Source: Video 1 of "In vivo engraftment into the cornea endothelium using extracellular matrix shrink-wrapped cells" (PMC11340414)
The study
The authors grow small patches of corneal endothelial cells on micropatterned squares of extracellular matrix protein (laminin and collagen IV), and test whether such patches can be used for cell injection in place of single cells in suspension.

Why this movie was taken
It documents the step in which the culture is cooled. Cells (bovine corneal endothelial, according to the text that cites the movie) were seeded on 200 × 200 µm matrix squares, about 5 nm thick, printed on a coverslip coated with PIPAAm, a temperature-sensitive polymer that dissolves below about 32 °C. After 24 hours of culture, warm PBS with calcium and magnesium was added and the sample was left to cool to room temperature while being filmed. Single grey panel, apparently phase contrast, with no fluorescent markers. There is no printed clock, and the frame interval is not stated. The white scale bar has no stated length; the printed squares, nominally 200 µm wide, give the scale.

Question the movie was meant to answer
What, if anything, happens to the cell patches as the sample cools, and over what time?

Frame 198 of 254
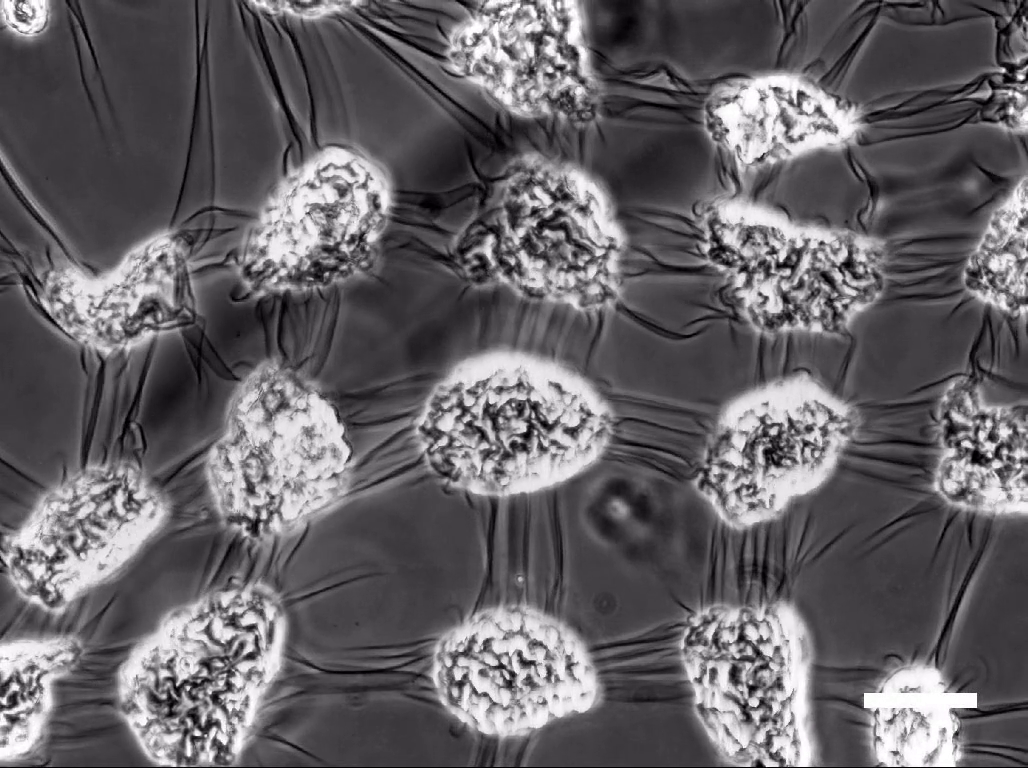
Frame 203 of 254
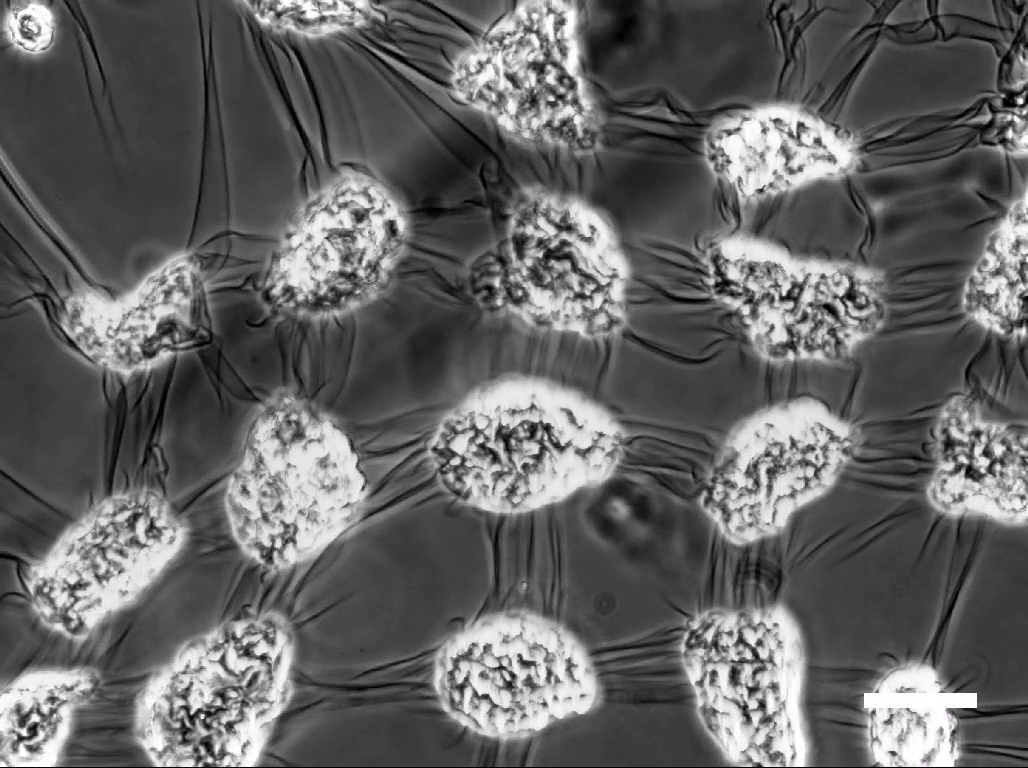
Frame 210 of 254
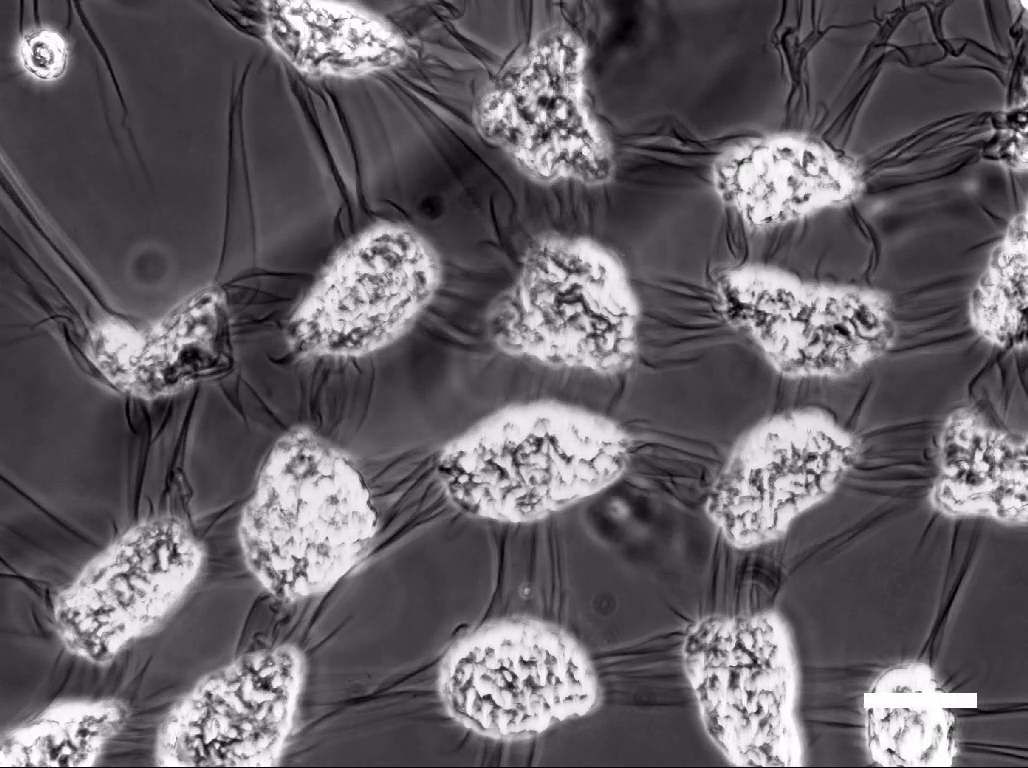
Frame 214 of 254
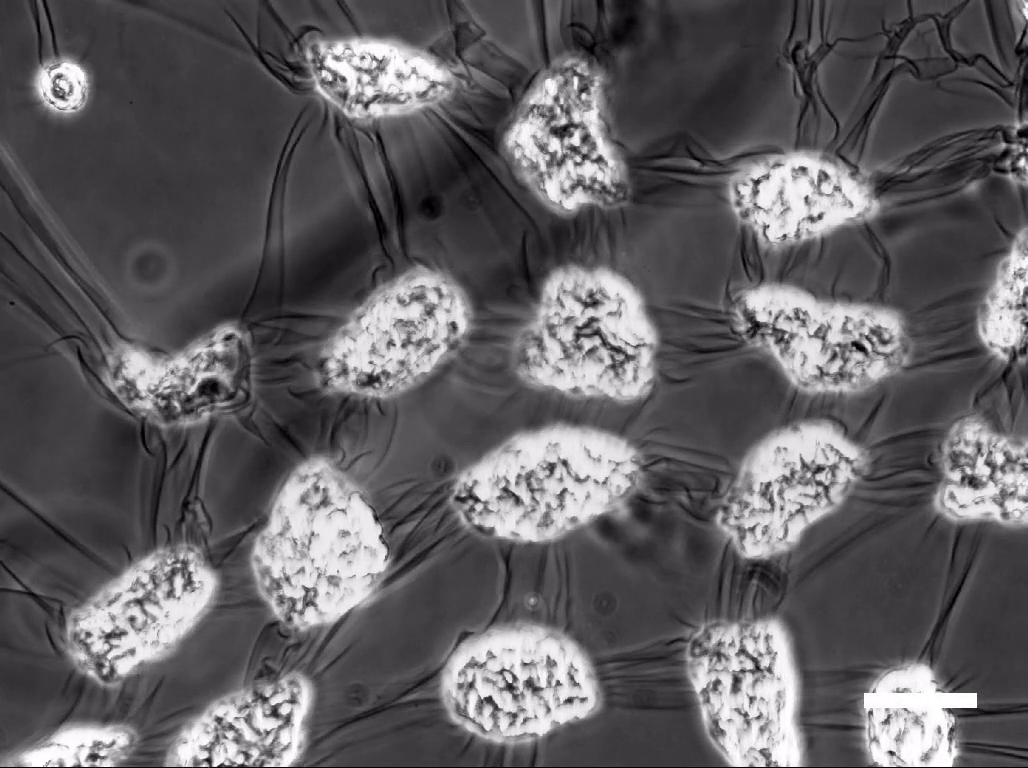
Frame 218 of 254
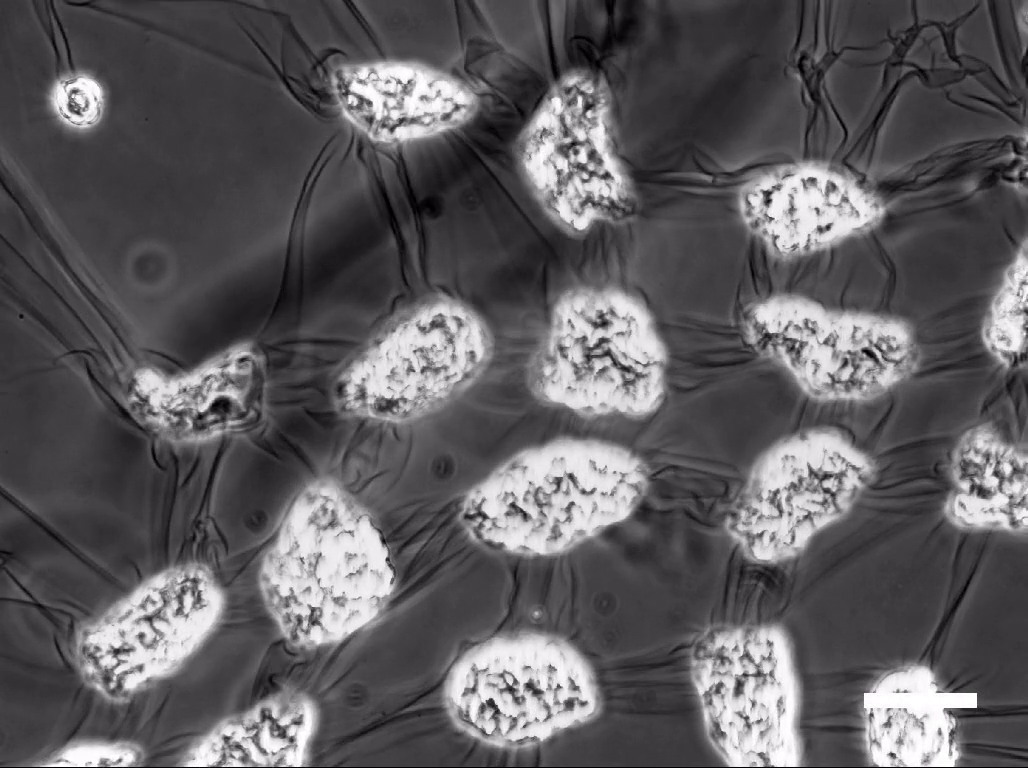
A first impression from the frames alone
A particle riding the film goes out of focus before the folds fade, so fading may partly be a change of height. Seen: the particle is a sharp point on the folds through about frame 198, then becomes a small ring by about 203-214 and stays ring-like, while patch surfaces remain sharp. The folds also look softer by 225-232 and are mostly gone by 239. Inference: the film between patches, or at least the particle on it, changed height relative to the patches. Note 18 dismissed defocus because patches stay sharp, but the film can move separately from thick clusters. Fading is therefore weaker evidence that the film had dissolved.

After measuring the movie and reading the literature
Film folds fade; defocus is only partly excluded
As the cooled polymer film disappears between cell patches, one speck riding on it drifts out of focus before most of the fading; in one corner the film fades around details that stay sharp, which points to real loss of film, but over most of the field this movie cannot separate fading from a change of height.

A test that I relied on failed its control. Comparing spatial frequencies seemed to show that the folds fade and do not blur. Applied to real refocusing at the start of the movie, the same test answered 'fade' in 9 of 9 cases. I withdraw it as evidence against defocus.

On cooling, the polymer under the patches wrinkles into folds between them, and these later disappear. The first reader saw a particle on one fold turn into a ring and asked whether the film had merely changed height.

The observation is right. The particle is a compact bright spot through about frame 192, carries a faint halo by 194-198, and its ring grows from 5-6 to 9.6 px by frame 222. During 200-226 it moves as part of a film shared by the two approaching mounds. The film there, or the particle alone, left the focal plane, by an unknown distance. This is one particle.

Two facts that do not depend on a blur model argue that much of the later fading is real. The ring stays at 8.8-9.6 px from 222 to 237 while contrast of the neighbouring folds falls from 24 to 11 by 234 and 7 by 238. In the upper-right corner, strands vanish while pointed remnants joined to them stay sharp to the last frame, and a moving dark speck stays about 4-6 px wide. Dust rings that change with refocusing in frames 3-5 hardly change at 206-254, so drift of the microscope is unlikely.

Elsewhere the answer is mixed. In 14 gaps between mounds, fading fitted better than blurring in 9 at frame 230 and 7 at frame 234, with median softening of about 1 px; given the failed control, even these counts only describe shape. Softening and contrast loss go together in many gaps, so the finding's caution is fair there.

After frame 238 the particle shifts about 16 px relative to mounds whose spacing hardly changes. I infer a weakened link; bending in the flow is also possible.

The paper states dissolution and release; Fig. 2d shows folds soft at 75 s and gone at 100 s without comment. Supplementary Figs 1 and 2 do not show film height in this step. A related paper already says that PIPAAm swells and dissolves.

I judge contrast loss the main cause at 222-239 at 0.85 in the upper-right corner and 0.7 over the field. Height, mechanism and complete dissolution are untested. A z-stack with beads in the film would decide.

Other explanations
1. Fading at 222-239 is mainly a height change of the film. For: 1 particle defocuses; blur preferred in 5 of 14 gaps at frame 230 and 7 of 14 at 234; real defocus can mimic fading in my fit. Against: flat ring during the main fade; sharp remnants and speck upper right. About 0.2 over the whole field, 0.1 in the upper right. As a contributor in many gaps: about 0.7.
2. Microscope focus or stage drift. For: intensity jumps and sway at 235-246. Against: 2 dust rings nearly constant at 206-254 (that they report focus is inferred from frames 3-5). About 0.07.
3. The particle alone lifts off or rolls and the film stays put. For: the other speck stays sharp. Against at 200-226: it moves by a fraction of the approach of the two mounds. About 0.3.
4. Film swells to index match but is still present at 254. Fits equally well. Weakly against: at 238-247 the particle shifts about 16 px in x relative to the lower mound while mound spacing changes by a few px, and it sways about twice as far; bending in flow would also do this. About 0.3; this overlaps with process 2 above.

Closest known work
PMC5645409 (opened, passages): fibronectin nanofibres released from PIPAAm by surface-initiated assembly; says the layer begins to 'swell and dissolve' as fibres contract. Same: polymer, trigger, swelling before dissolution, phase-contrast time-lapse. Differs: no cells; no folds or film height in the passages read. PMC11340414 (source, opened): dissolution and release. PMC7145875, PMC11435103, PMC11279292 (search listing only; not opened): anchored or coated PNIPAM films. What is left as new is only a caution about reading this movie: 1 defocusing particle, and softening along with fading in many gaps. No listed paper describes that.

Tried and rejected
Fade-versus-blur spectral fit: recovered synthetic pure fade, pure blur and mild mixtures but failed for strong blur plus fade, and misread real defocus as fade in 9 of 9 tests at frames 2-4; withdrawn as evidence against defocus. Frames 1-4 may also include some sample shift, so this control is imperfect, but a test that fails it cannot be relied on. Left-hand folds after 236: near noise. Whole-frame sharpness: confounded by thickening patches. Dark tube at upper right: fixed dust present from frame 1, not a fold. First dark-speck track followed a fold until 235 and lost the speck after 246; redone. Tuft tracking drifts late and is not used as a substrate reference. Particle profiles before about 194 are mixed with folds. No duplicate frames at 226-254; frame 11 is a dark glitch outside the interval.

